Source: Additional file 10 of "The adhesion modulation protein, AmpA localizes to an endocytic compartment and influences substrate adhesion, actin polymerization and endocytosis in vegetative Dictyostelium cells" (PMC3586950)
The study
The authors compare growing (vegetative) Dictyostelium discoideum amoebae that are wild type, lack the ampA gene, or overexpress AmpA, and ask what this protein does in single growing cells, including how they move in different surroundings.

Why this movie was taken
It shows the AmpA-overexpressing strain in an under-agar assay; companion movies show wild-type and ampA-null cells in the same assay. Cells were placed in a well cut in a thin layer of 0.8% agar on a glass coverslip, with 0.5 mM folic acid, a chemoattractant, in a separate well or trough. Cells that leave the well move between the agar and the glass. They were imaged from underneath with a 40x objective, 3 to 5 h after plating. The frames are a single greyscale transmitted-light panel with no fluorescent marker. Images were taken every 10 s for 5 min (31 frames; playback 2 frames per second). Scale bar 20 µm. The direction of the folic acid source is not marked in the frames.

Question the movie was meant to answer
How do AmpA-overexpressing cells move, and what shapes and protrusions do they make, when migrating under agar on glass in a folic acid gradient?

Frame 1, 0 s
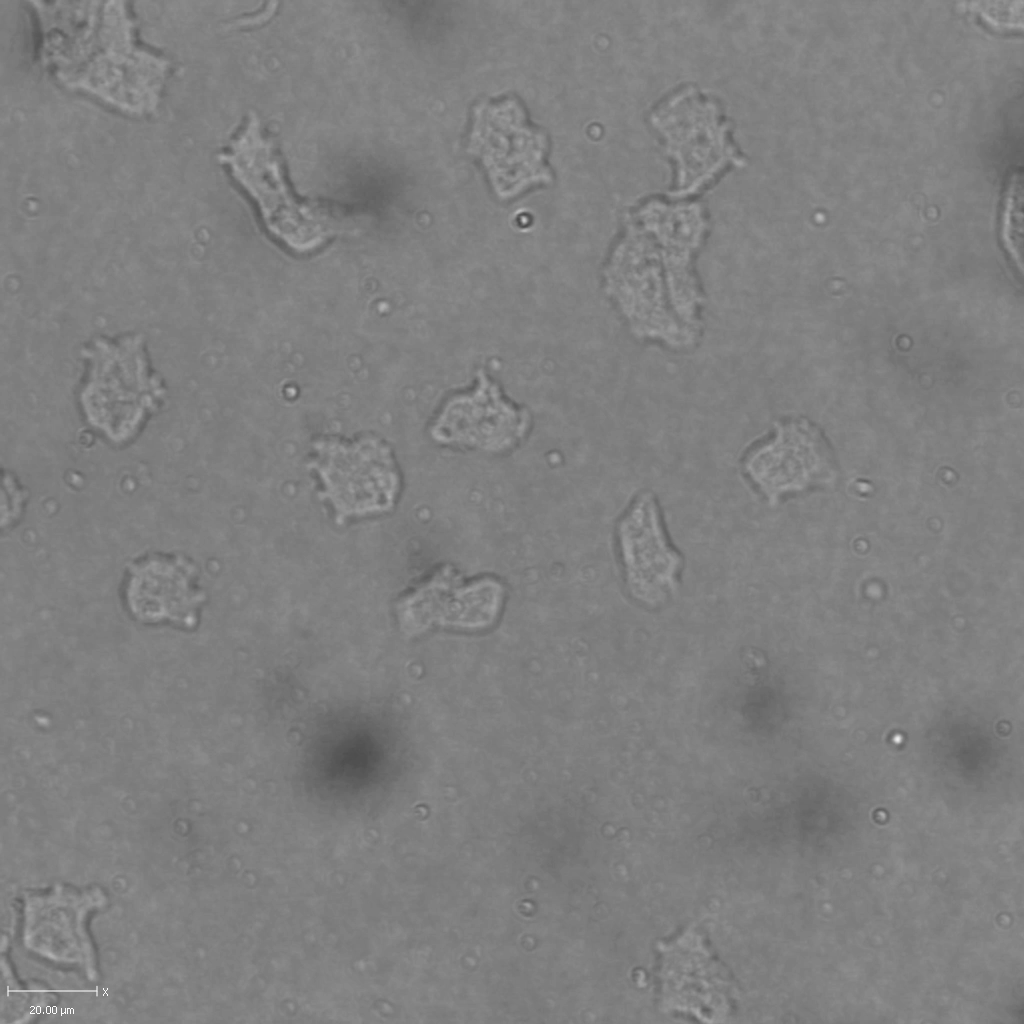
These are growing Dictyostelium amoebae, squeezed into the thin space they make between agar and glass. Growing cells hunt bacteria by sensing folic acid through a G-protein-coupled receptor, fAR1 (PMC5969738). In general, signalling downstream of it biases Arp2/3-driven actin assembly toward the source, while myosin II contracts the rear and sides. Adhesion to the glass supplies grip but must also be released, and AmpA, a secreted protein, has been linked in earlier work to reduced adhesion. The experiment asks how excess AmpA changes movement and protrusion when cells must also push against overlying gel. In starved cells chasing cyclic AMP, extra load shifts movement from actin-filled pseudopods to pressure-driven blebs (PMC7007555); whether growing cells do the same is less certain.

At the start the cells are dispersed, mostly single with a few touching, and look pressed flat: many span about 20 µm, with granules and vesicles spread across the body. Several have one smooth, rounded margin and an opposite margin broken into short spikes and knobs. That suggests polarity, with the smooth side perhaps advancing and the ragged side perhaps retracting from adhesion points, but a single frame cannot tell fronts from rears. Others are elongated or angular, and they share no obvious orientation. The small knobs could be blebs, stubby actin projections or retraction remnants; how fast they appear and disappear should help decide.

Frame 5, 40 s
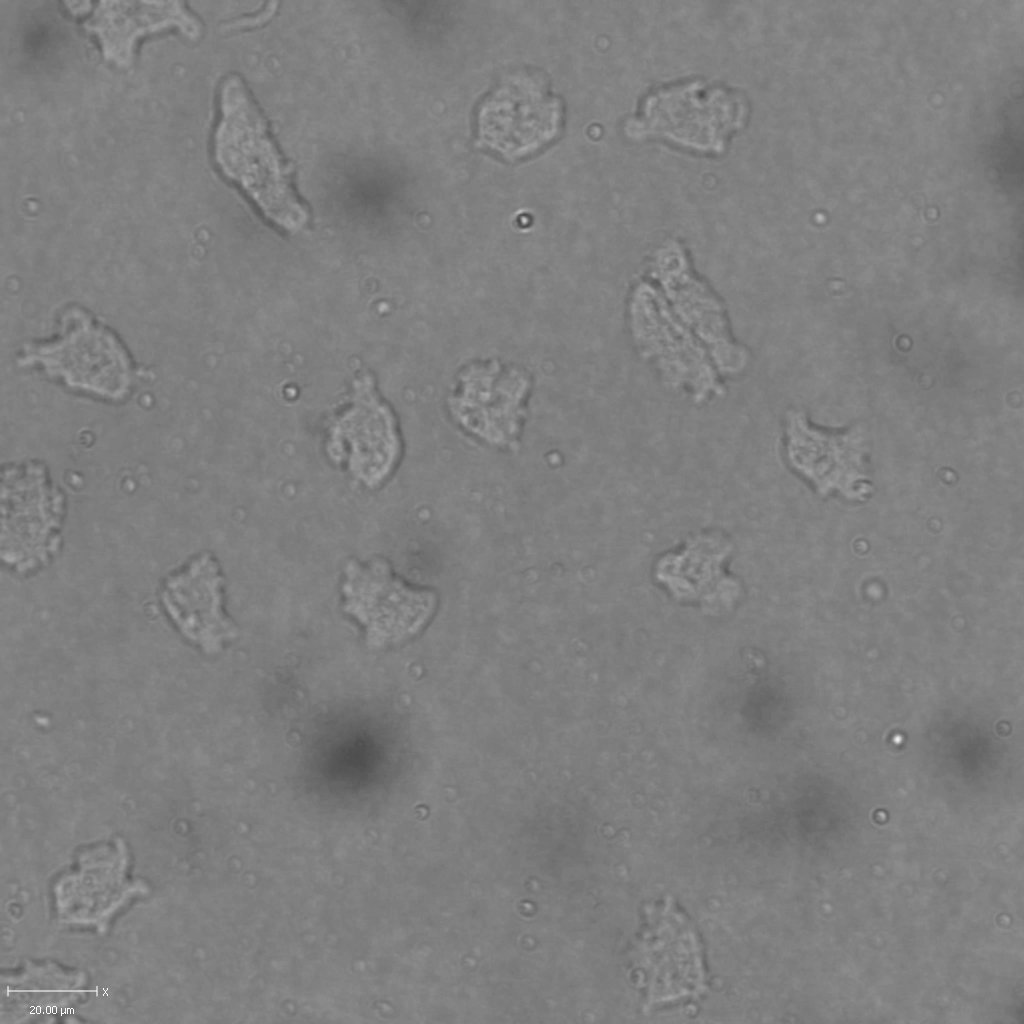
The cells are crawling quickly and remodelling their edges all the time, so grip on the glass is presumably released about as fast as it forms. Several travel roughly 7-15 µm in 40 s, whereas one in the middle of the field changes shape repeatedly and gains only about 4 µm. Their paths diverge, and neighbours head in different directions, so no shared folic acid response is evident yet.

The first note's guess about polarity now looks wrong for many cells: the knobby margin often leads while the smooth, curved margin is drawn in behind, which probably reflects myosin II tension at the rear. Protrusion is not always ragged, since another cell advances with a broad lobe. One elongated cell withdraws a long tail and straightens, and another shortens and pushes out sideways, turning its axis.

Knobs change within 10 s, which favours active protrusion over retraction remnants, but blebs typically appear in under a second (PMC5051935), so this sampling cannot separate them from actin-driven projections.

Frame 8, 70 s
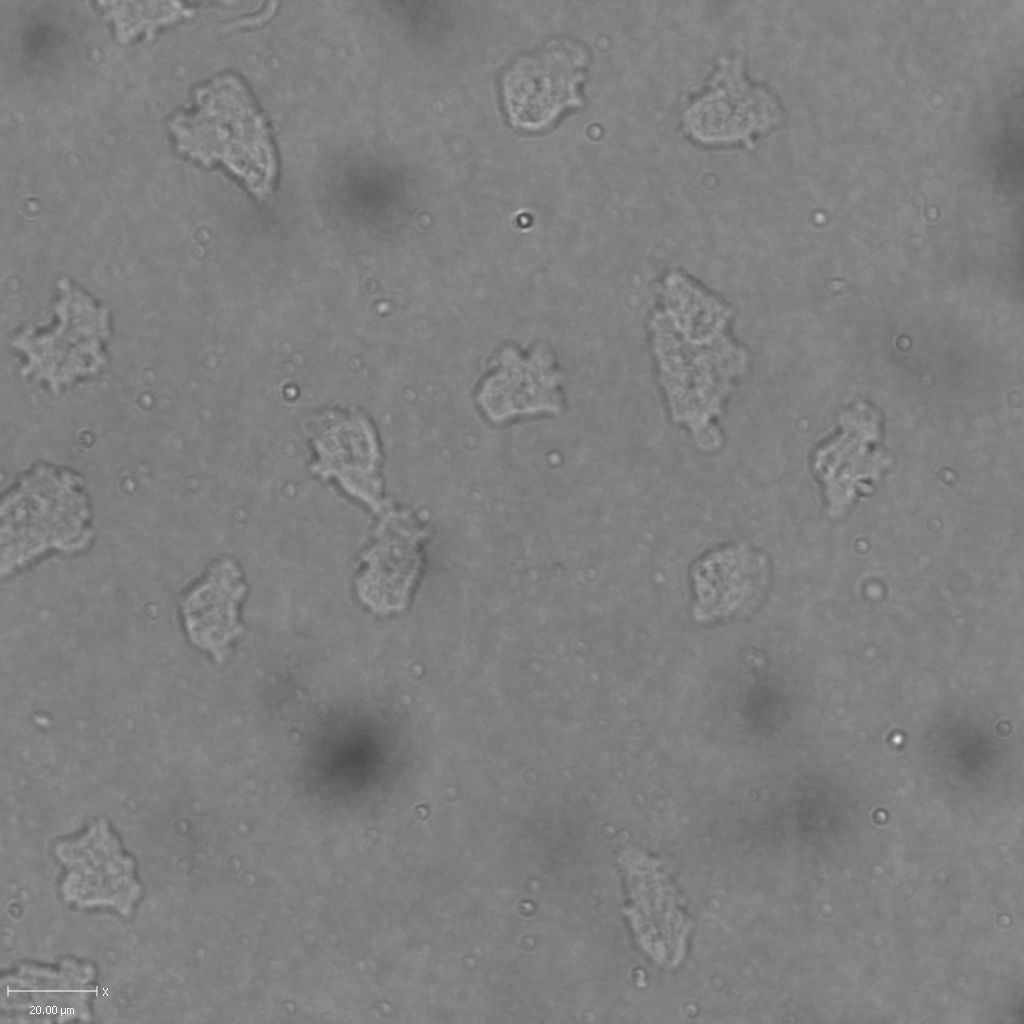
The cells keep fast locomotion going by turning new stretches of cortex into front while withdrawing old ends. The long cell near the top left shows this best: over 30 s it pushes a broad, irregular lobe from its flank and draws in its trailing tip, yet its body keeps the heading it already had and covers about 8 µm. Its front has therefore widened from a tip to a broad margin, rather than its polarity turning. Probably actin assembly has spread along the flank while myosin II retracts the tail. A mid-field cell supports the ragged-front reading, advancing with a cleft, two-lobed front ahead of a smooth rear. The cell at the bottom covers about 11 µm, narrowing as it goes, so detachment seems to keep pace with protrusion.

Two formerly separate cells now meet: one has a tapering process reaching back from its body as its neighbour advances toward it. The touching pair slide along each other and their boundary becomes hard to follow, probably through overlap; fusion is not shown. Headings still differ, so no common folic acid bias is evident.

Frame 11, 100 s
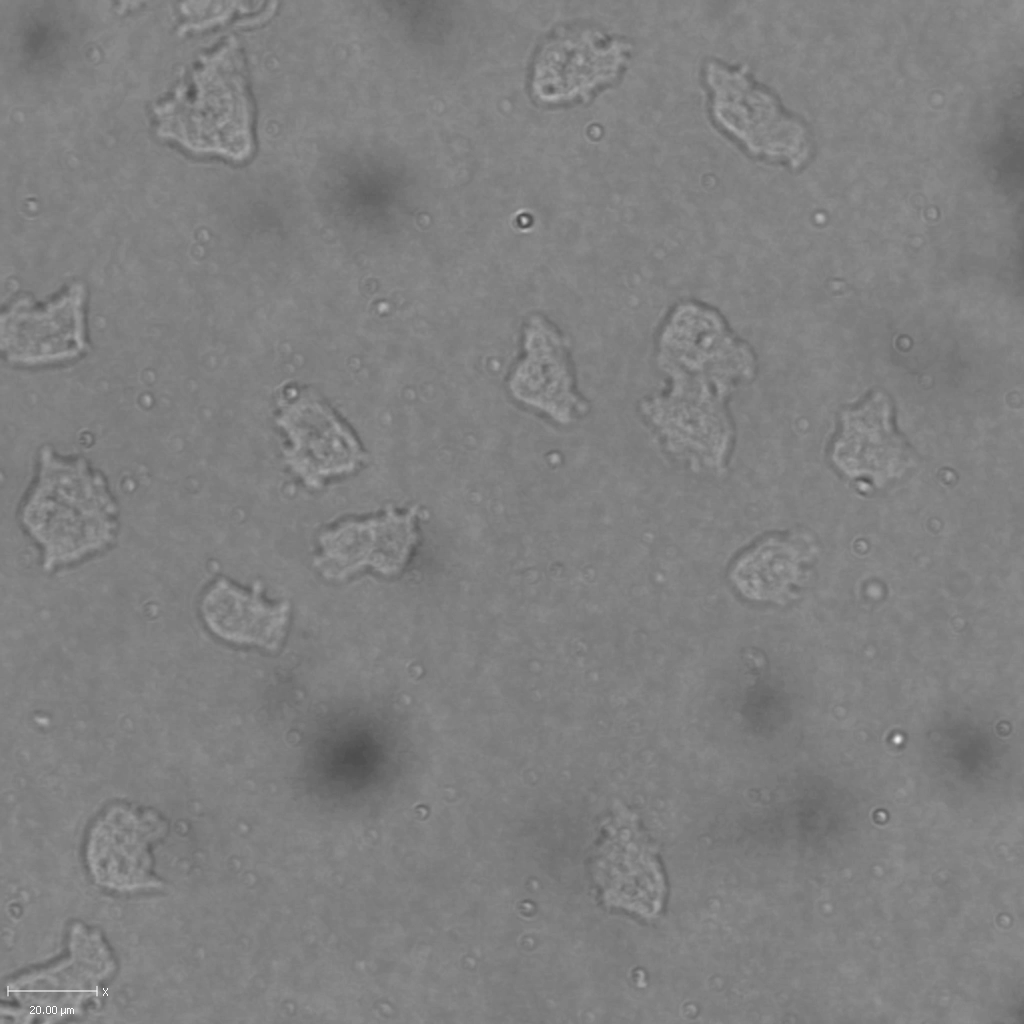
The cells are breaking contacts as readily as they make them, so cell-cell adhesion here is weak or quickly released. The touching mid-field pair stays joined by the tapering process until about 80 s, then parts by 90 s as the upper cell draws that process in and its partner pushes a lobe out sideways. The process therefore ends up behaving as a tail. The overlapping pair now shows two bodies joined at a waist, which further argues against fusion.

Below the separating pair, a cell turns roughly a quarter circle: a smooth flank lobe appears within 10 s, then the old end shrinks to a knob, so the new front precedes retraction of the old one. Near the left margin, another cell forms thin spikes with straight or concave edges between them, probably cortex pulled taut between remaining attachments.

The bottom cell holds its heading for another 11 µm or so, but the population still lacks a common direction.

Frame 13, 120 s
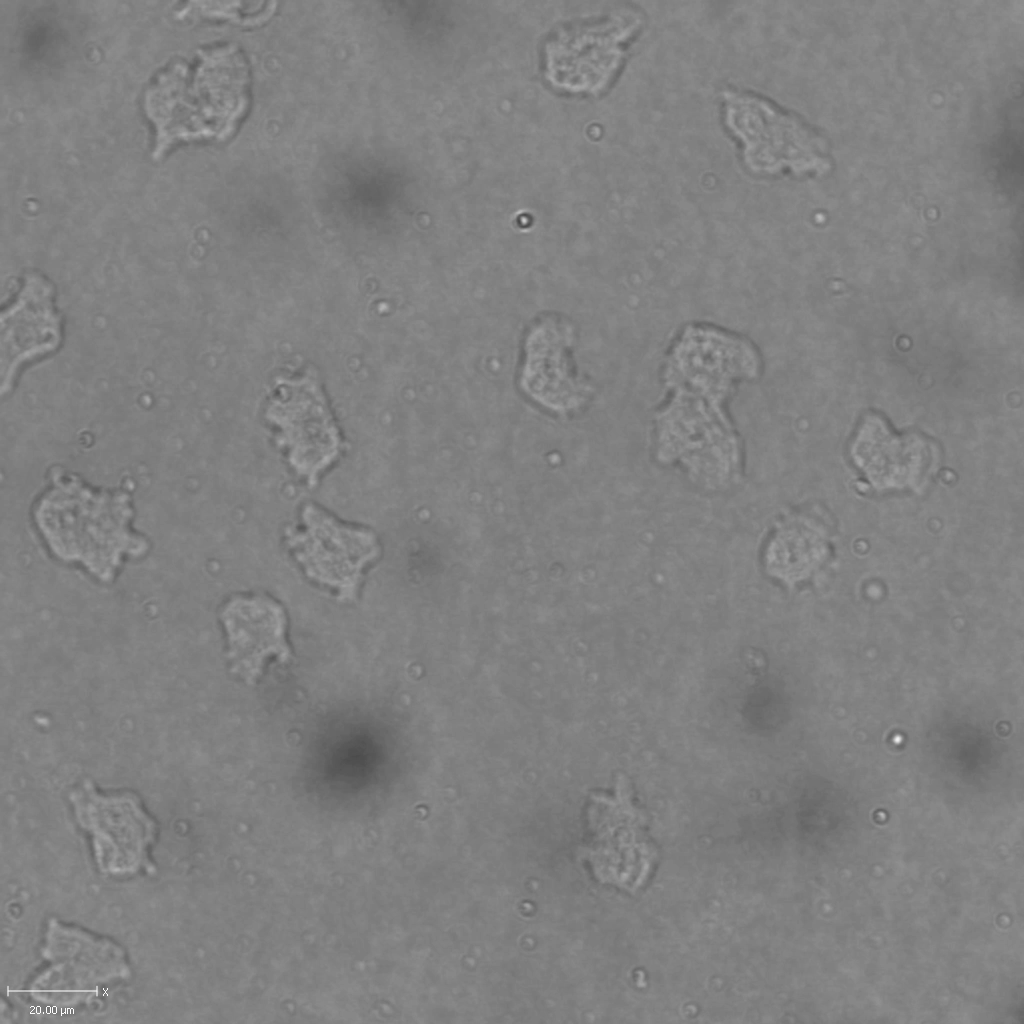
The cells are relocating their protrusive cortex within 10-20 s, so polarity at this scale looks like a short-lived contest between competing fronts. In the cell below the mid-left pair, knobs at one end disappear by 110 s as knobs appear at the opposite end, and the body shifts about 5 µm toward the new ones. The lower member of the pair loses its upper spikes and extends new projections from its far end and lower side, gaining about 8 µm. Probably local actin assembly collapses at one site as another takes over, with myosin II smoothing the abandoned edge.

At the left margin, the corner where the cell earlier drew out a spike carries a knob at 110 s and a rounded lobe at 120 s. That stretch of cortex was therefore not just held by an old attachment, as suggested earlier; it could still protrude.

The bottom cell instead keeps its heading, moving about 6 µm in 20 s, nearly 18 µm/min. The joined pair stays connected at its waist, and headings across the field remain mixed.

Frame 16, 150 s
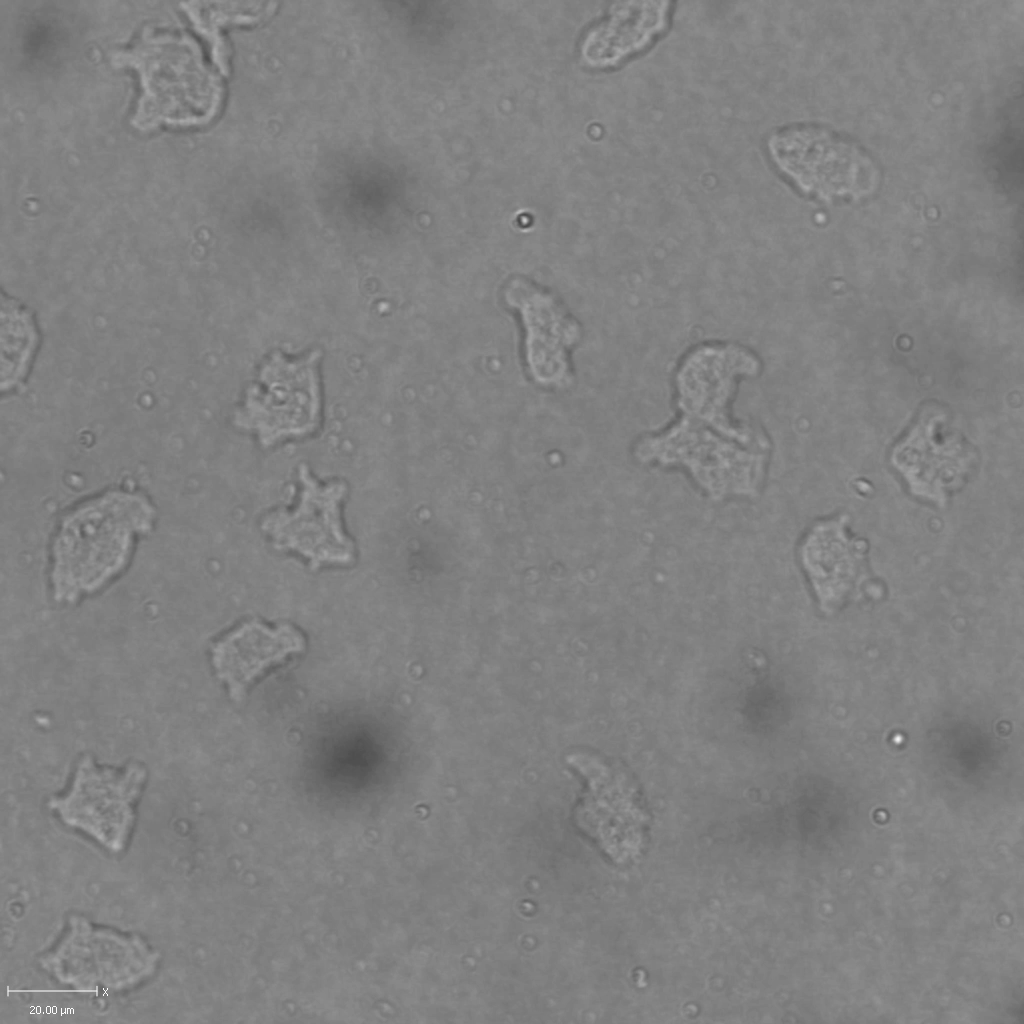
The cells switch between two arrangements of cortex: many small competing protrusions, or one or two dominant fronts with smooth flanks. The left cell consolidates, its scattered knobs giving way to a lobe and a narrower opposite end. Probably actin assembly concentrates at the ends while cortical tension straightens the sides. The upper-right cell also loses its jagged outline but keeps travelling, advancing about 12 µm in 30 s. Ragged edges are therefore not required for fast movement here.

The mid-left pair touch tip to tip at 130 s and part by 140 s as the upper cell withdraws; its partner then branches, with concave edges between arms. At the upper left, a neighbour extends a long process alongside another cell between 140 and 150 s. The overlapping pair stays together, but a clearer boundary supports two separate cells.

The bottom-centre cell bends its front sideways into a hook while its body still covers about 8 µm in 30 s, roughly 16 µm/min. A front can thus swing to the side without stalling the cell. Headings remain mixed.

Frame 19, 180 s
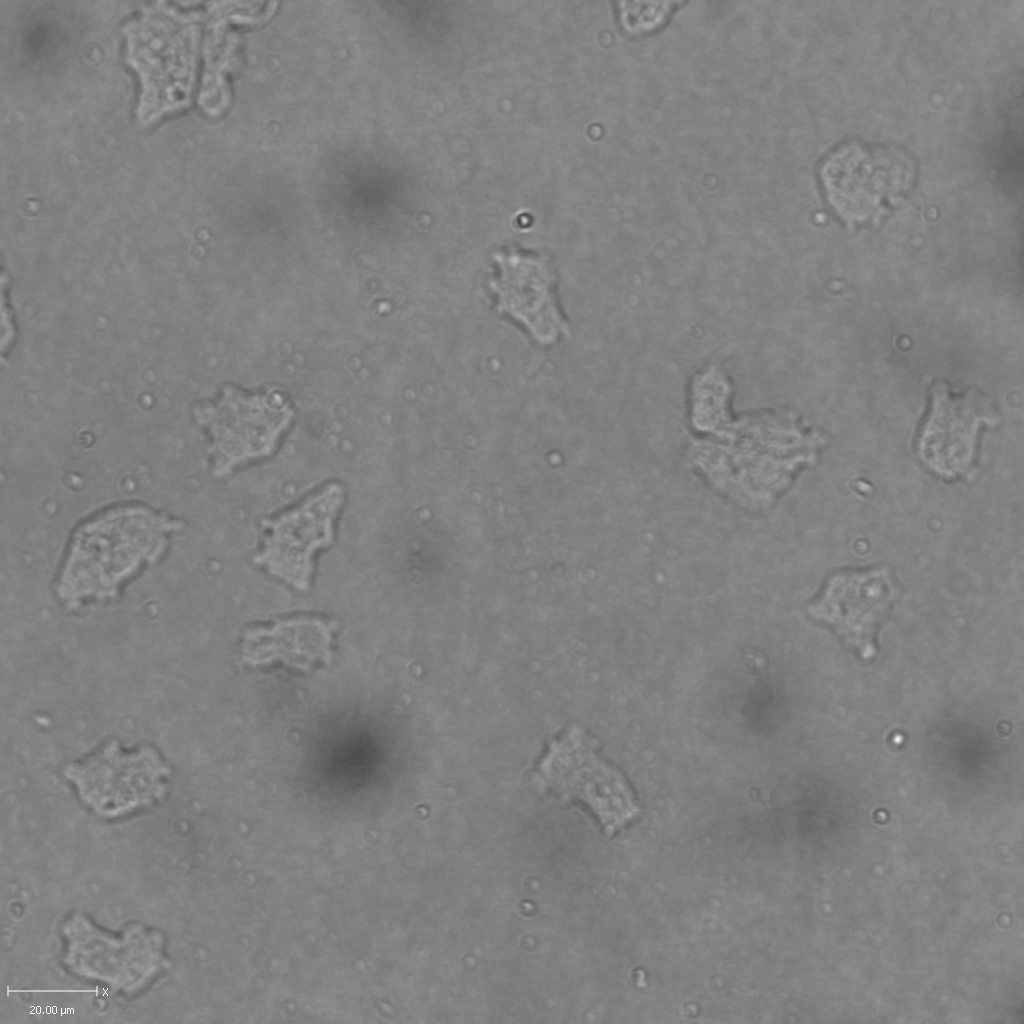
The cells separate protruding from travelling: an arm moves a cell only if it wins and the rest lets go. The branched mid-left cell shoots out one long arm by 160 s and keeps a second, then withdraws the second between 170 and 180 s, ending about 4 µm from where it began. The left cell likewise stretches a pointed tip while its far end stays put, probably still gripping. Its neighbour above instead advances a ragged front with a smoother rear, moving about 10 µm. That cell is passing over a small ring-like particle, which now lies about 3 µm from where it rested before the cell covered it, so the cell probably dragged it along.

The bottom-centre cell replaces its hooked tip with a broad ragged front and keeps moving at about 16 µm/min, so changing the form of the front again costs it little speed.

In the overlapping pair, the upper cell loses its hooked process while the lower one withdraws an arm and advances on the opposite side. More of the upper cell may now lie across its partner; a boundary persists. Headings remain mixed.

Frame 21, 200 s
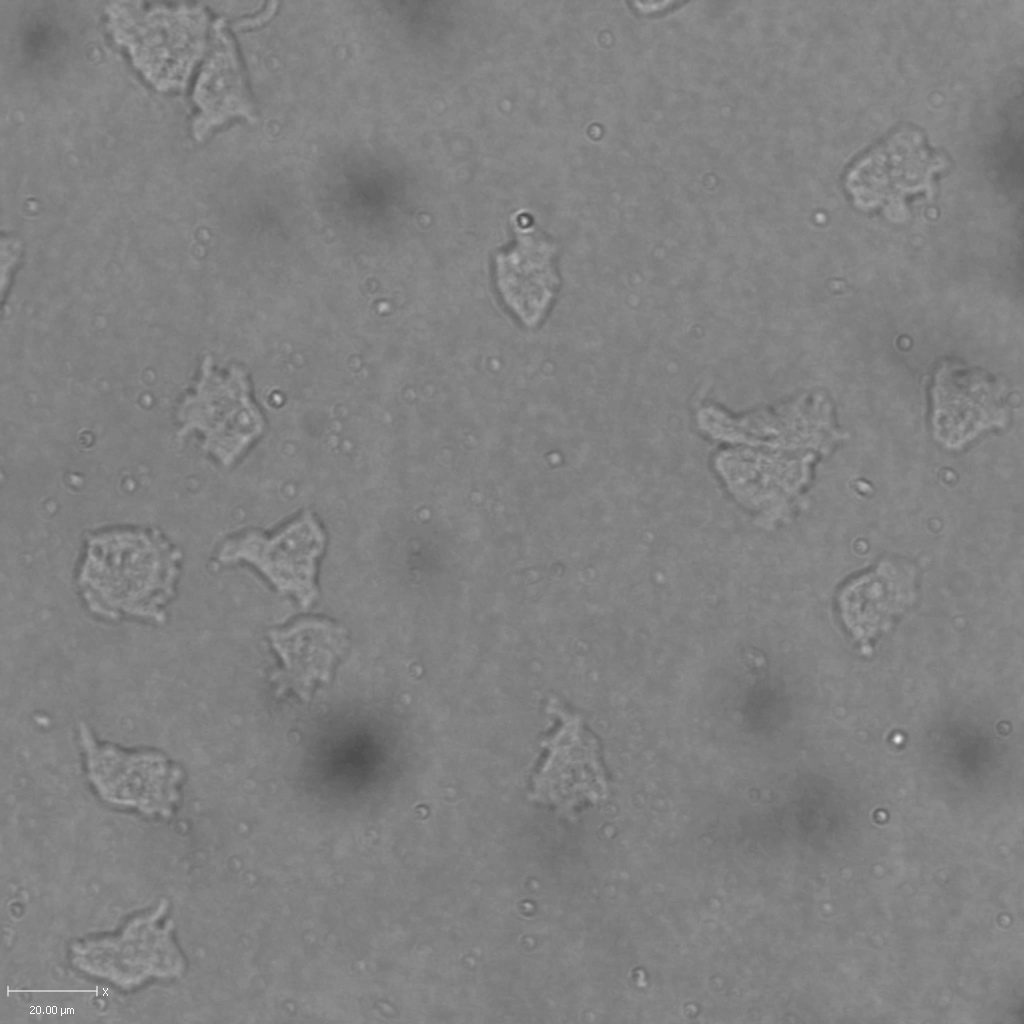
The cells keep replacing one protrusion with another; a long arm does not commit a cell to a direction. The mid-left cell reduces the arm it kept at 180 s to a thin spike by 190 s, then grows a small knob on another side into an arm, gaining roughly 5 µm in 10 s and reaching a small particle at its tip. That earlier "winner" was therefore only temporary. Its lower neighbour turns about a quarter circle, pushing ragged projections from its flank while the opposite edge curves smoothly.

The left cell withdraws both stretched ends and becomes compact with a knobbly margin, so its far-end grip was released. Probably contractile tension won before a new dominant front was set.

The cell above slides off the ring-like particle and leaves it behind, so it did not keep it as food. At bottom centre, a narrow tip advances while the old rear shortens and knobs appear beside it, so its front is contested again, although its body keeps its course. The overlapping pair's sharper boundary strengthens the case against fusion. Headings remain mixed.

